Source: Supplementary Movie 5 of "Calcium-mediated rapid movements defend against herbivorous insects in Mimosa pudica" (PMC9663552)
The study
The authors made transgenic M. pudica expressing the calcium indicator GCaMP6f and used imaging, surface electrode recordings, drugs and genome editing to study how the plant responds to touch, wounding and insects.

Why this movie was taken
It is the untreated leaf, for comparison with leaves given a calcium channel blocker or a calcium chelator in other movies. A leaflet of a cut leaf standing in water is wounded with scissors; the label "wounding" and white arrow mark the site. The leaf is seen from its lower (abaxial) side by wide-field fluorescence microscopy. There is one panel and one channel: GCaMP6f, brighter when cytosolic calcium rises, in false colour from black and purple (low) through red and yellow to white (high). Leaflets are borne in pairs on a stalk, the rachilla; the base of each leaflet is its motor organ, the tertiary pulvinus. Yellow arrows are added by the authors. The printed clock runs from 0.0 to 30.0 s. No scale bar is visible in the frames checked.

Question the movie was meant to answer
Does cytosolic calcium change after a leaflet is wounded, and if so where and when, and does the leaf move?

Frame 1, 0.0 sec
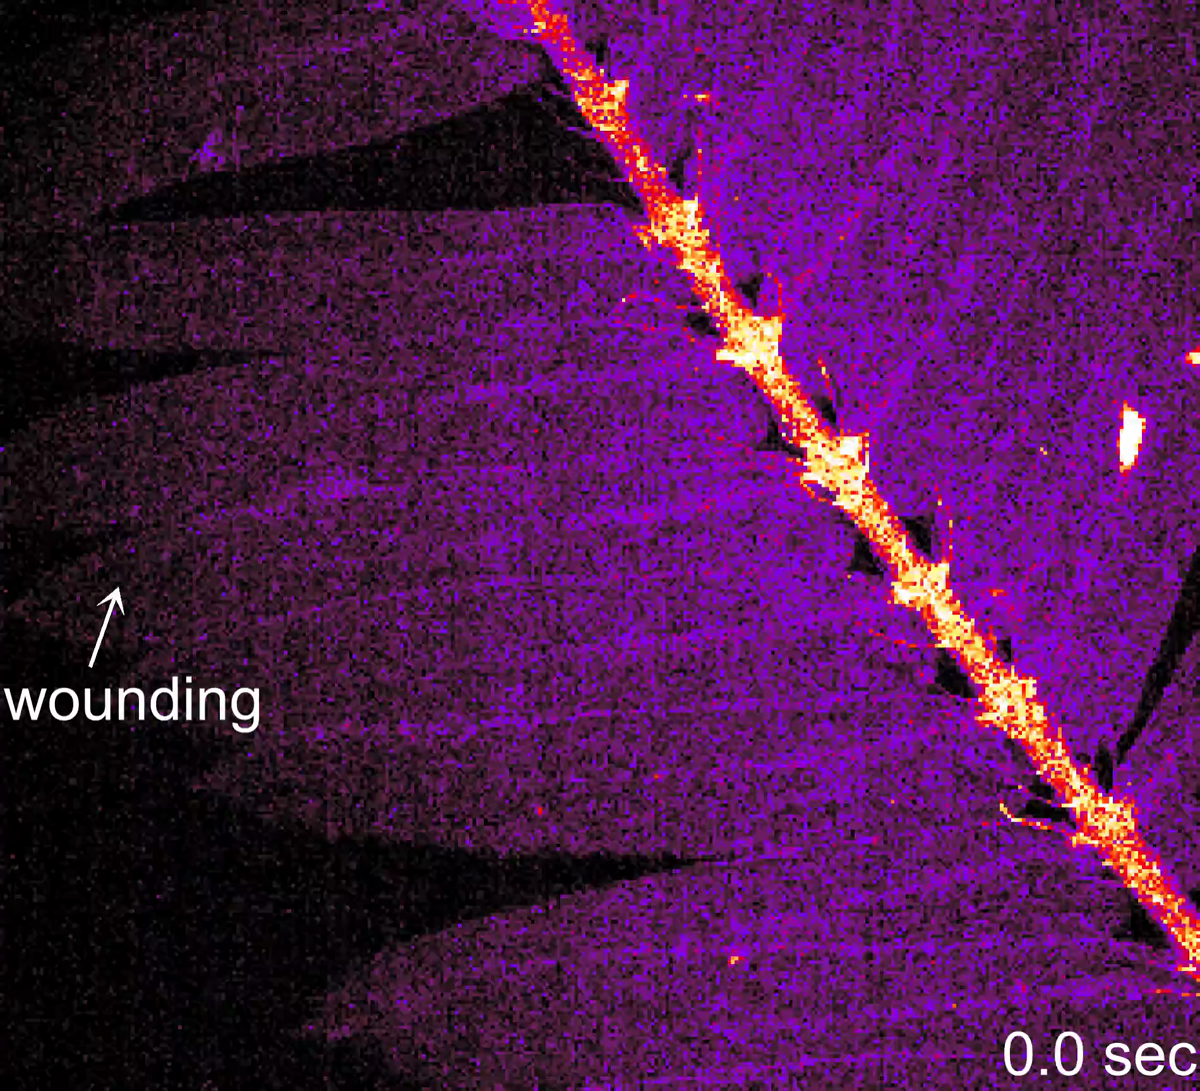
The leaf is at rest, its leaflets spread flat in pairs along the rachilla and overlapping their neighbours with only narrow gaps, so the tertiary pulvini are presumably still turgid. Each pulvinus is a hinge of motor cells around a vascular core, and the veins, faintly visible in several blades, converge toward it and connect the blade to the rachilla.

From other work on Mimosa, a wound triggers electrical signals that travel through the vascular tissue. When these reach a pulvinus, calcium rises in its motor cells, and potassium and chloride leave with water following. The cells on the upper side lose turgor and the leaflet folds upward, which here would be away from the viewer. The scissor cut near the outer end of one leaflet tests whether calcium rises along this route, and whether it reaches the pulvini before they bend.

GCaMP6f shows no local rise at the marked site yet, and the blades are uniformly dim. The rachilla and especially the pulvini are already bright, but this need not mean high resting calcium: thicker tissue, denser small cells, stronger reporter expression or autofluorescence could all contribute. It is therefore the change from this baseline that will report signalling.

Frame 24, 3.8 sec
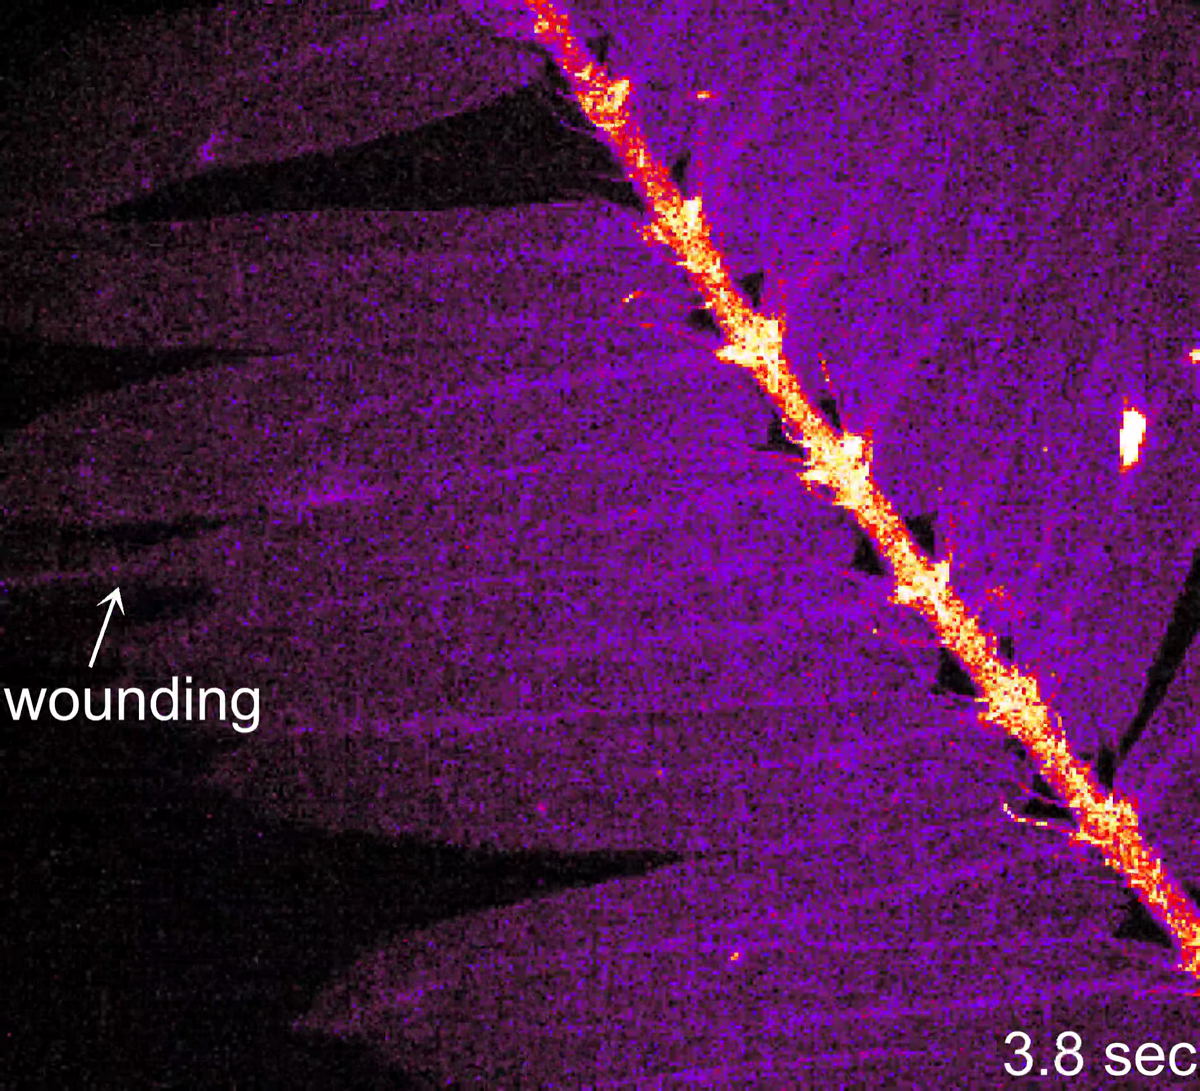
The leaf is still in its resting state, with no calcium signal launched along the veins. GCaMP6f stays near baseline in the marked leaflet, its neighbours, the rachilla and the pulvini, apart from flicker. The leaflets remain spread, so the motor cells have not lost enough turgor to fold them.

What has changed is mechanical and local. By the end of the interval, two dark wedges flank a narrow strip of tissue at the outer end of the marked leaflet. These are probably the scissor blades closing in, although gaps opened by displacement of the leaflet tips would look similar. The frames do not show whether the tissue has been cut.

In Mimosa, touch alone can trigger an action potential, so if the blades are already in contact, this handling has not yet evoked a detectable calcium rise. The steady signal in the pulvini also provides a short pre-response baseline against which a later rise can be judged.

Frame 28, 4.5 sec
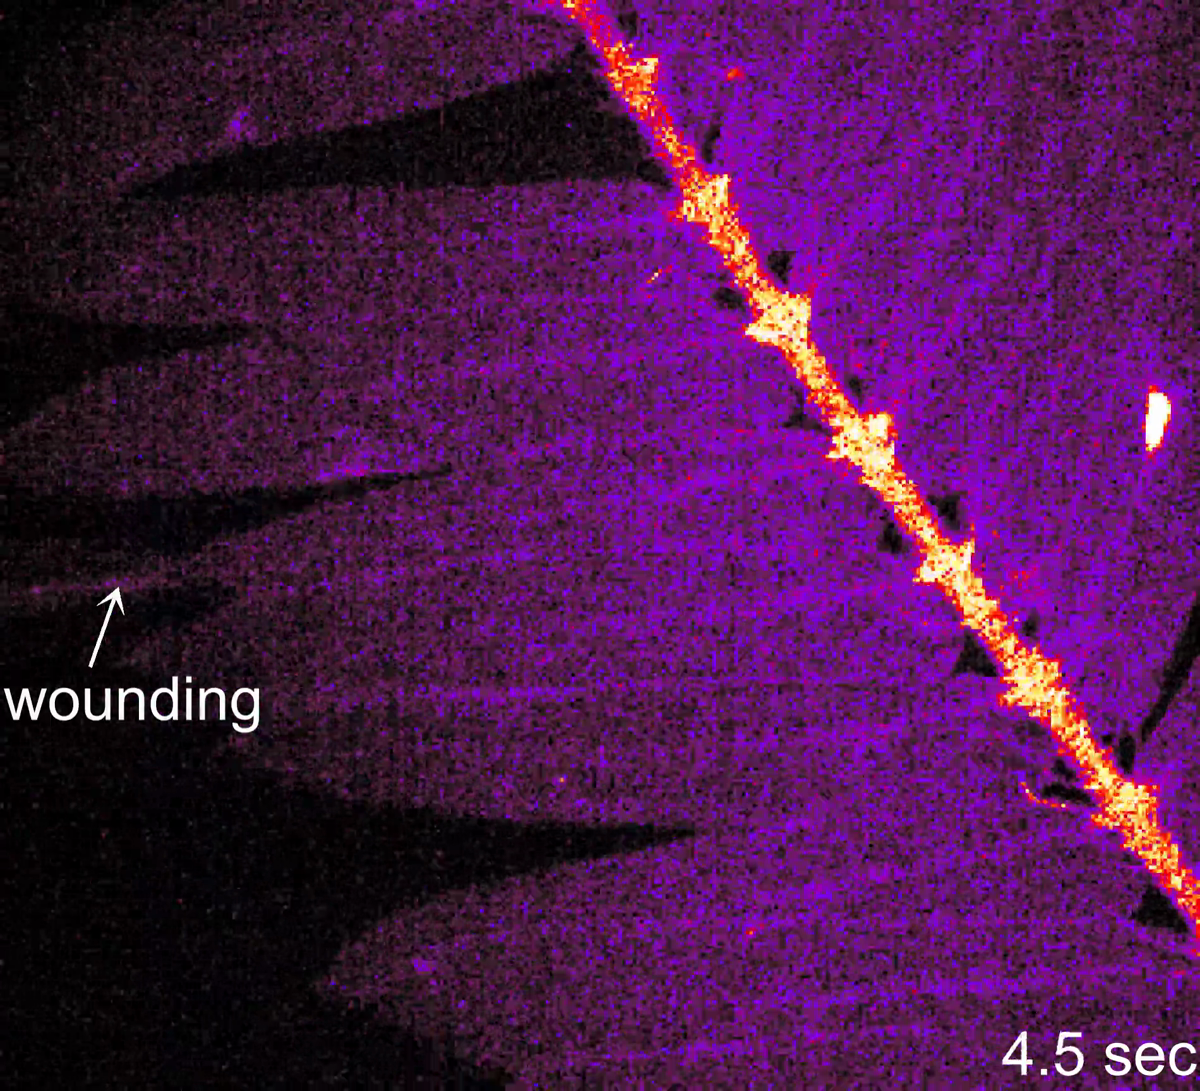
The leaf is being moved as a unit, and its own signalling and folding have not visibly begun. The rachilla, successive pulvini and most blades shift together by a similar amount while the leaflets stay broad and spread. Loss of turgor in the motor cells would instead swing the blades about their pulvini. The likely cause is scissors pushing or tugging at the marked leaflet, passed through the blade to the rachilla. Rachilla hairs also soften, so the leaf may have moved slightly in depth.

The marked leaflet has also separated further from one neighbour, and the gap now tapers well inward between the blades. That makes displaced leaflets a better explanation than a scissor blade for this wedge, contrary to my earlier preference; the darker patch on the other side remains ambiguous, and a cut is still not resolved.

GCaMP6f shows no sustained rise at the site, along the veins or in the pulvini, so this movement has not yet evoked a detectable calcium response.

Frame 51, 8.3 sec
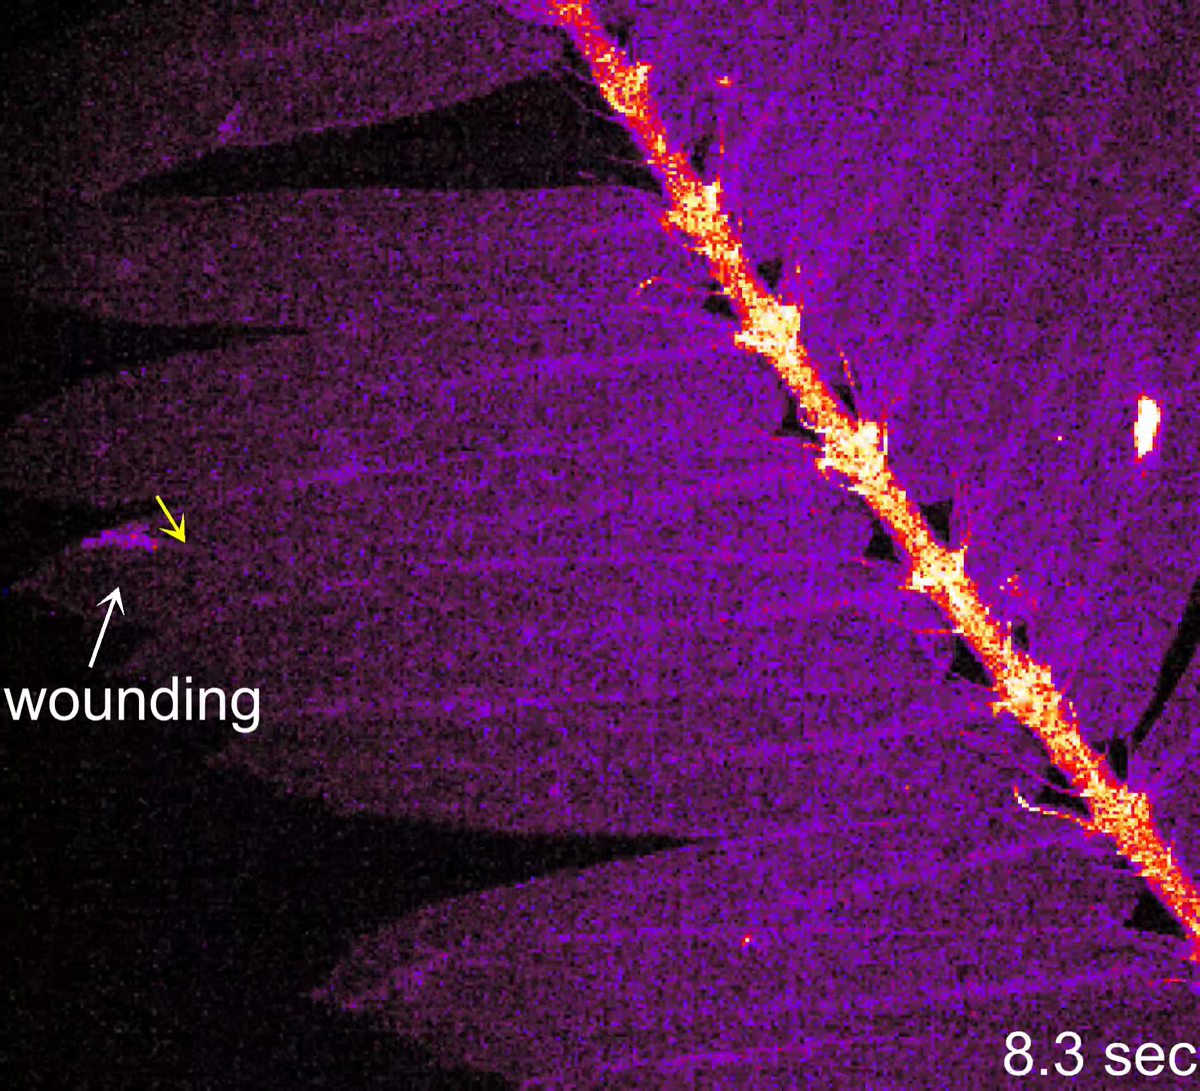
The wounded leaflet has begun a local response: GCaMP6f brightens in a narrow strip along the injured margin at about 4.8 s and stays bright from 5.1 s through 8.3 s, so cytosolic calcium is probably rising in cells beside the cut. Broken cells could trigger this by depolarising their neighbours and releasing their contents. In Arabidopsis, wounding is thought to release amino acids such as glutamate, which open the calcium-permeable channel GLR3.3 as they diffuse between cells (PMC9586480). Fluorescence from the exposed cut edge could add to this signal.

The response grows but stays close to the cut. The bright area roughly doubles between 5.1 and 8.3 s, mostly by thickening into the blade rather than by running toward the leaflet base, so a fixed glow from the cut edge cannot explain all of it. Neither the veins leading toward the rachilla nor the pulvini show a sustained rise, so the signal has probably not yet engaged a fast vascular route.

The marked leaflet has recoiled toward its neighbour and the dark wedges have largely closed, as expected once the scissors let go. Hairs and veins look sharper because the leaf has returned to focus. The leaflets remain spread, so their motor cells have apparently kept their turgor.

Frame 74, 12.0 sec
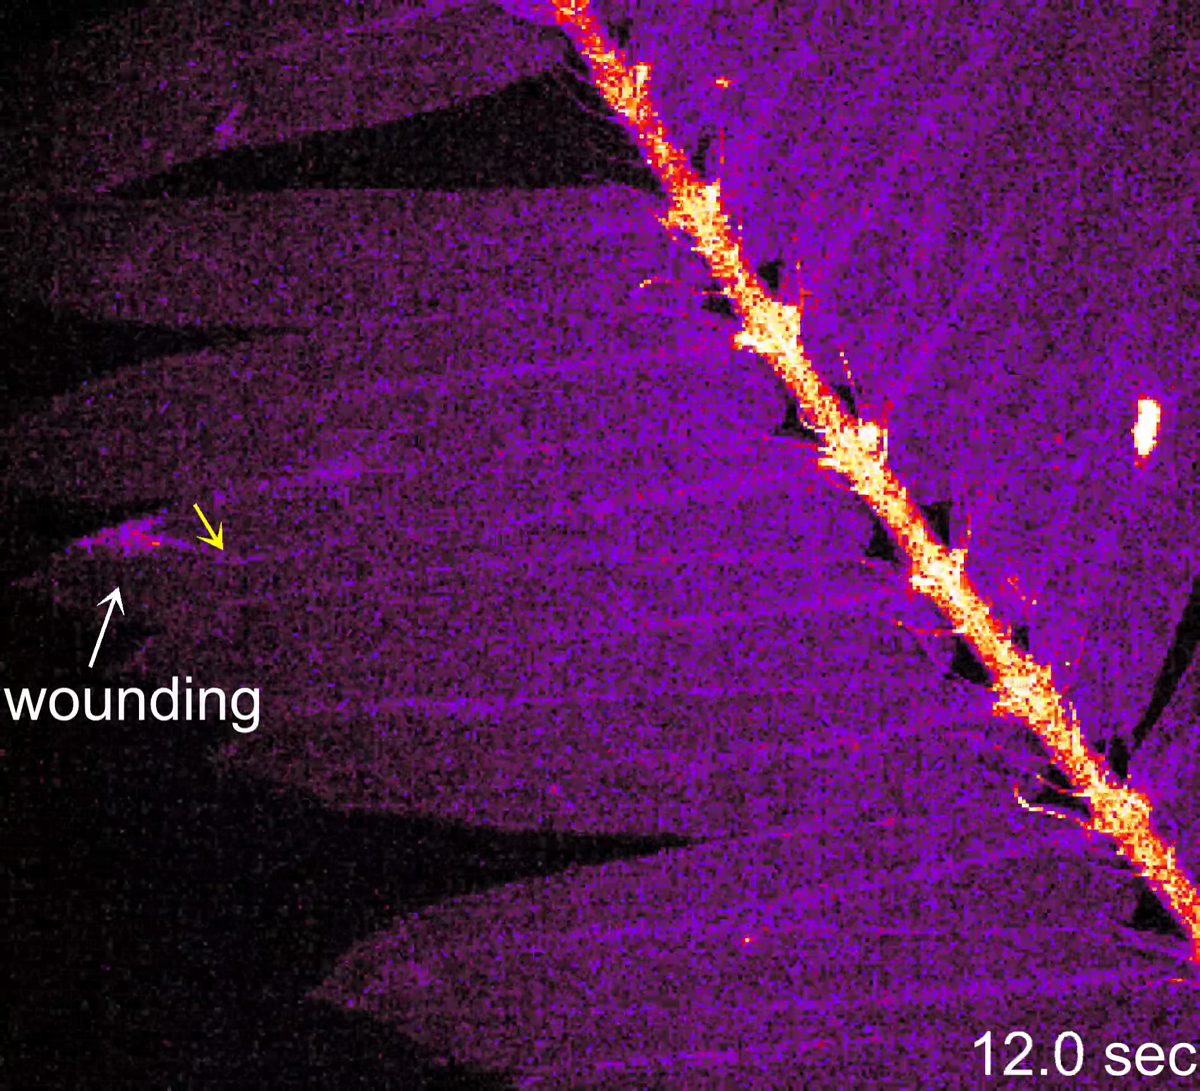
The wounded leaflet's calcium response is now spreading, slowly and only nearby. The GCaMP6f signal beside the cut has broadened into the blade, and by 12.0 s a faint, tapering extension points inward toward the authors' advancing arrow. This supports a rise in living cells beyond the wound, because glow from an exposed cut edge alone should not extend this way, though small movements of the margin may contribute.

The front has covered only a small fraction of the distance to the pulvinus in nearly 4 s. That pace suits wound chemicals such as glutamate moving through the cell walls and exciting successive cells, or relay through minor veins. The frames cannot separate these. In Mimosa, electrical signals in the main vascular tissue usually travel at millimetres to centimetres per second, so the signal has probably not yet triggered one.

The pulvini and rachilla hold their baseline and the leaflets stay spread, so a local calcium rise in the blade is not by itself enough to fold them.

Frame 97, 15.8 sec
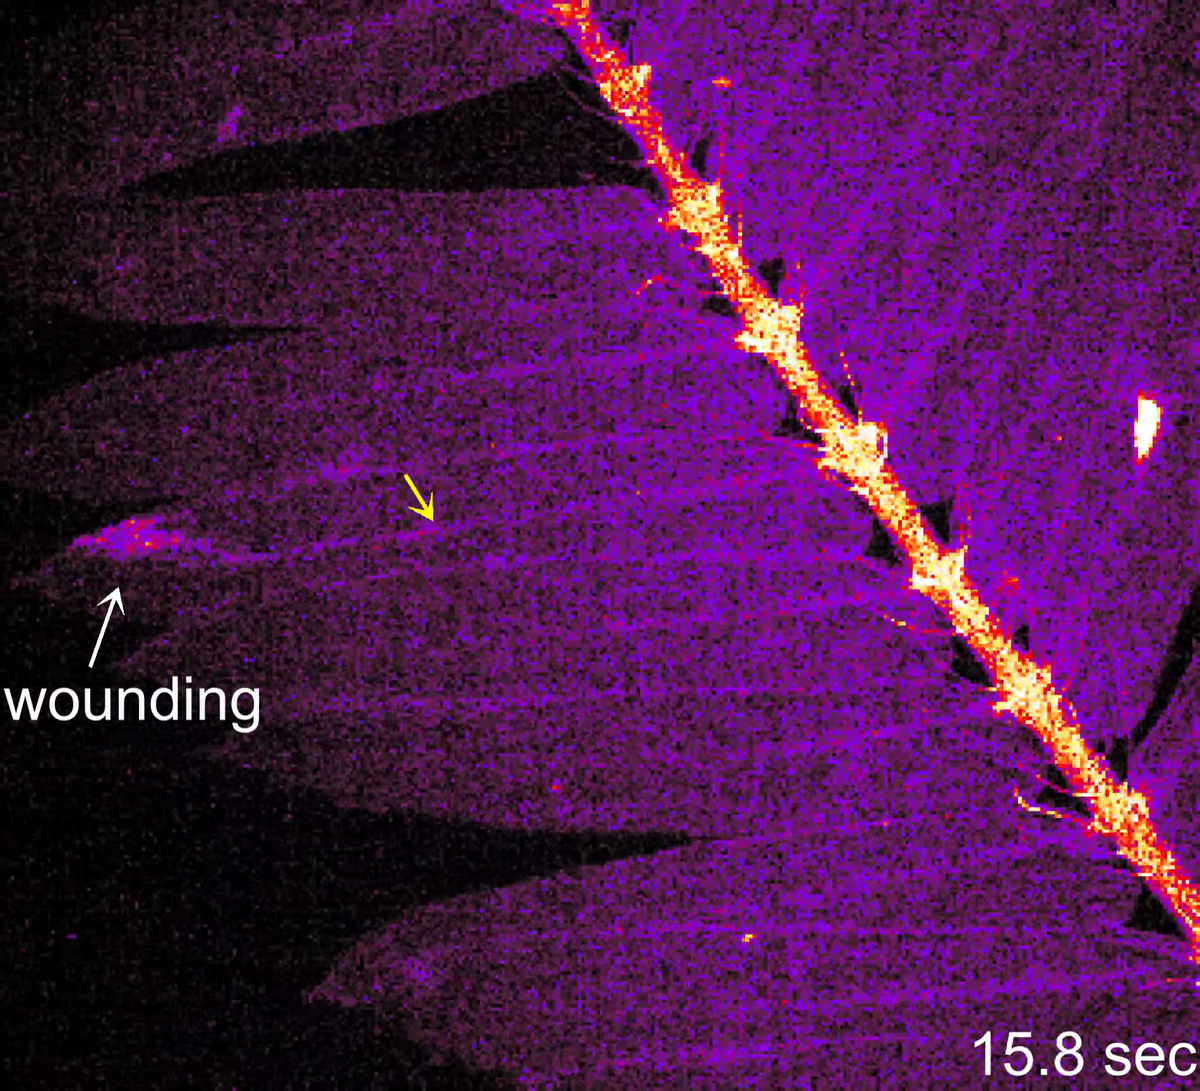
The calcium signal in the wounded leaflet has probably entered a vein and now travels toward the pulvinus. The faint extension already present at 12.0 s lengthens into a GCaMP6f line. It first runs inward beside the cut, then joins a vein heading for the rachilla, and by 15.8 s it reaches roughly a third of the way to the leaflet base. Veins were already faintly visible, so the exact front is uncertain, and I lean partly on the authors' arrow to place it.

The arrow now advances steadily and several times faster than before, which favours relay along vascular cells over simple diffusion through the blade. Depolarisation, or glutamate and pressure changes in the vein, could each open calcium channels ahead of the front; calcium imaging alone cannot separate them.

The cells at the wound stay bright over a broader patch, so their response outlasts the departing front. The pulvini hold their baseline and the leaflets stay spread, consistent with a signal that has not yet reached the motor cells.

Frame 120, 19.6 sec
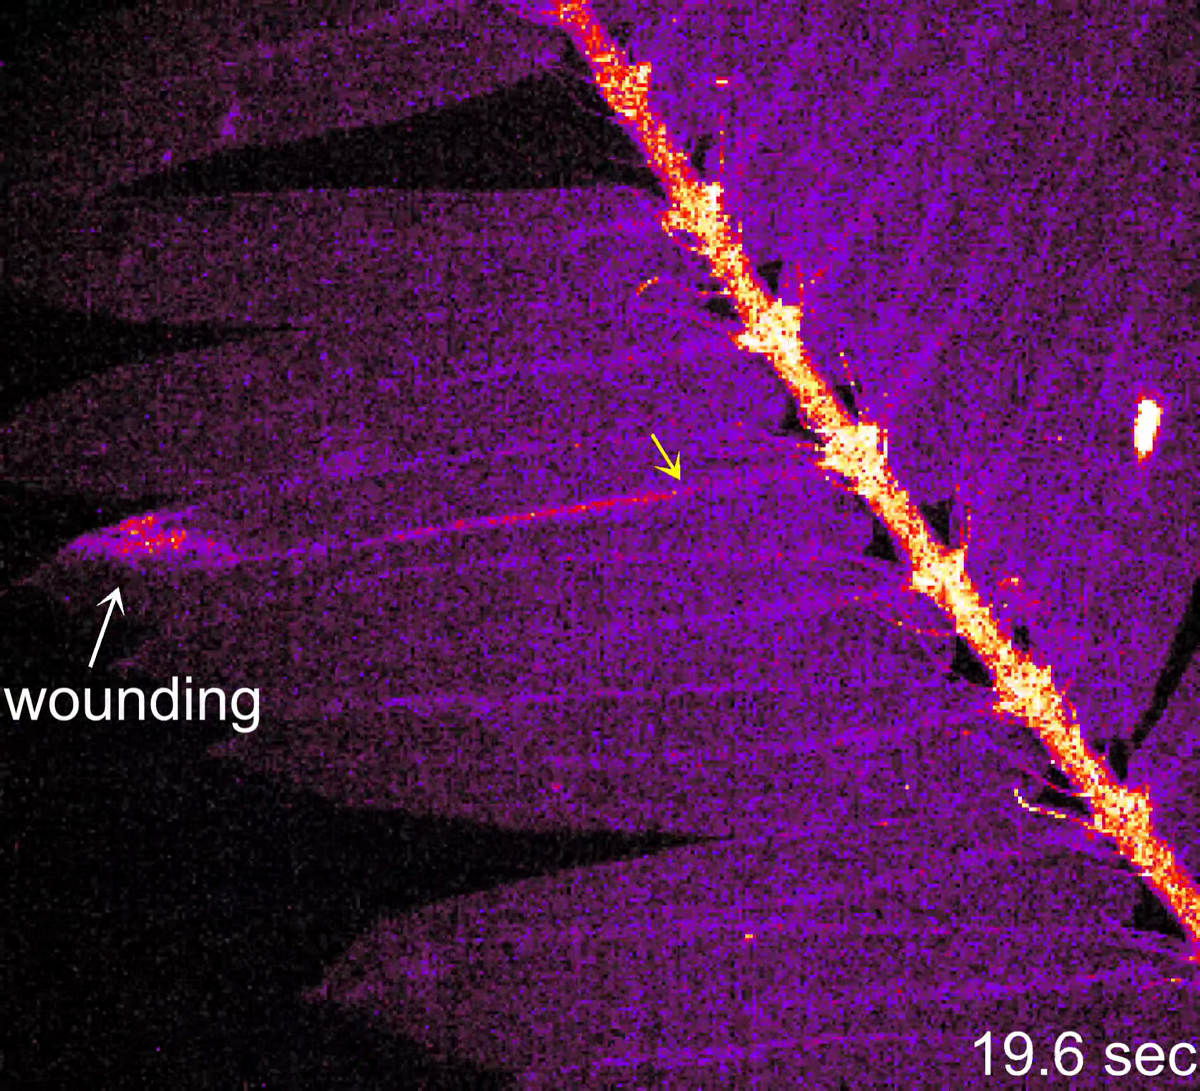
The calcium signal is now clearly a wave running along one vein toward the wounded leaflet's own pulvinus. The GCaMP6f line brightens as it lengthens and now covers about three quarters of the route from wound to leaflet base. The visible front matches the authors' arrow, so the vascular route inferred earlier no longer rests on the arrow.

The wave advances at a nearly constant pace, about a tenth of the route per second, without fading. Simple diffusion would slow and weaken with distance, so cells along the vein are probably renewing the signal, perhaps by depolarisation opening calcium channels; a chemical carried in the vein that excites each cell in turn remains possible. Calcium stays high behind the front, so these cells have not yet cleared it.

Flanking blade tissue and parallel veins do not join in, suggesting a preferred vascular path. The pulvini remain at baseline and the leaflets stay spread: the wave precedes any visible folding.

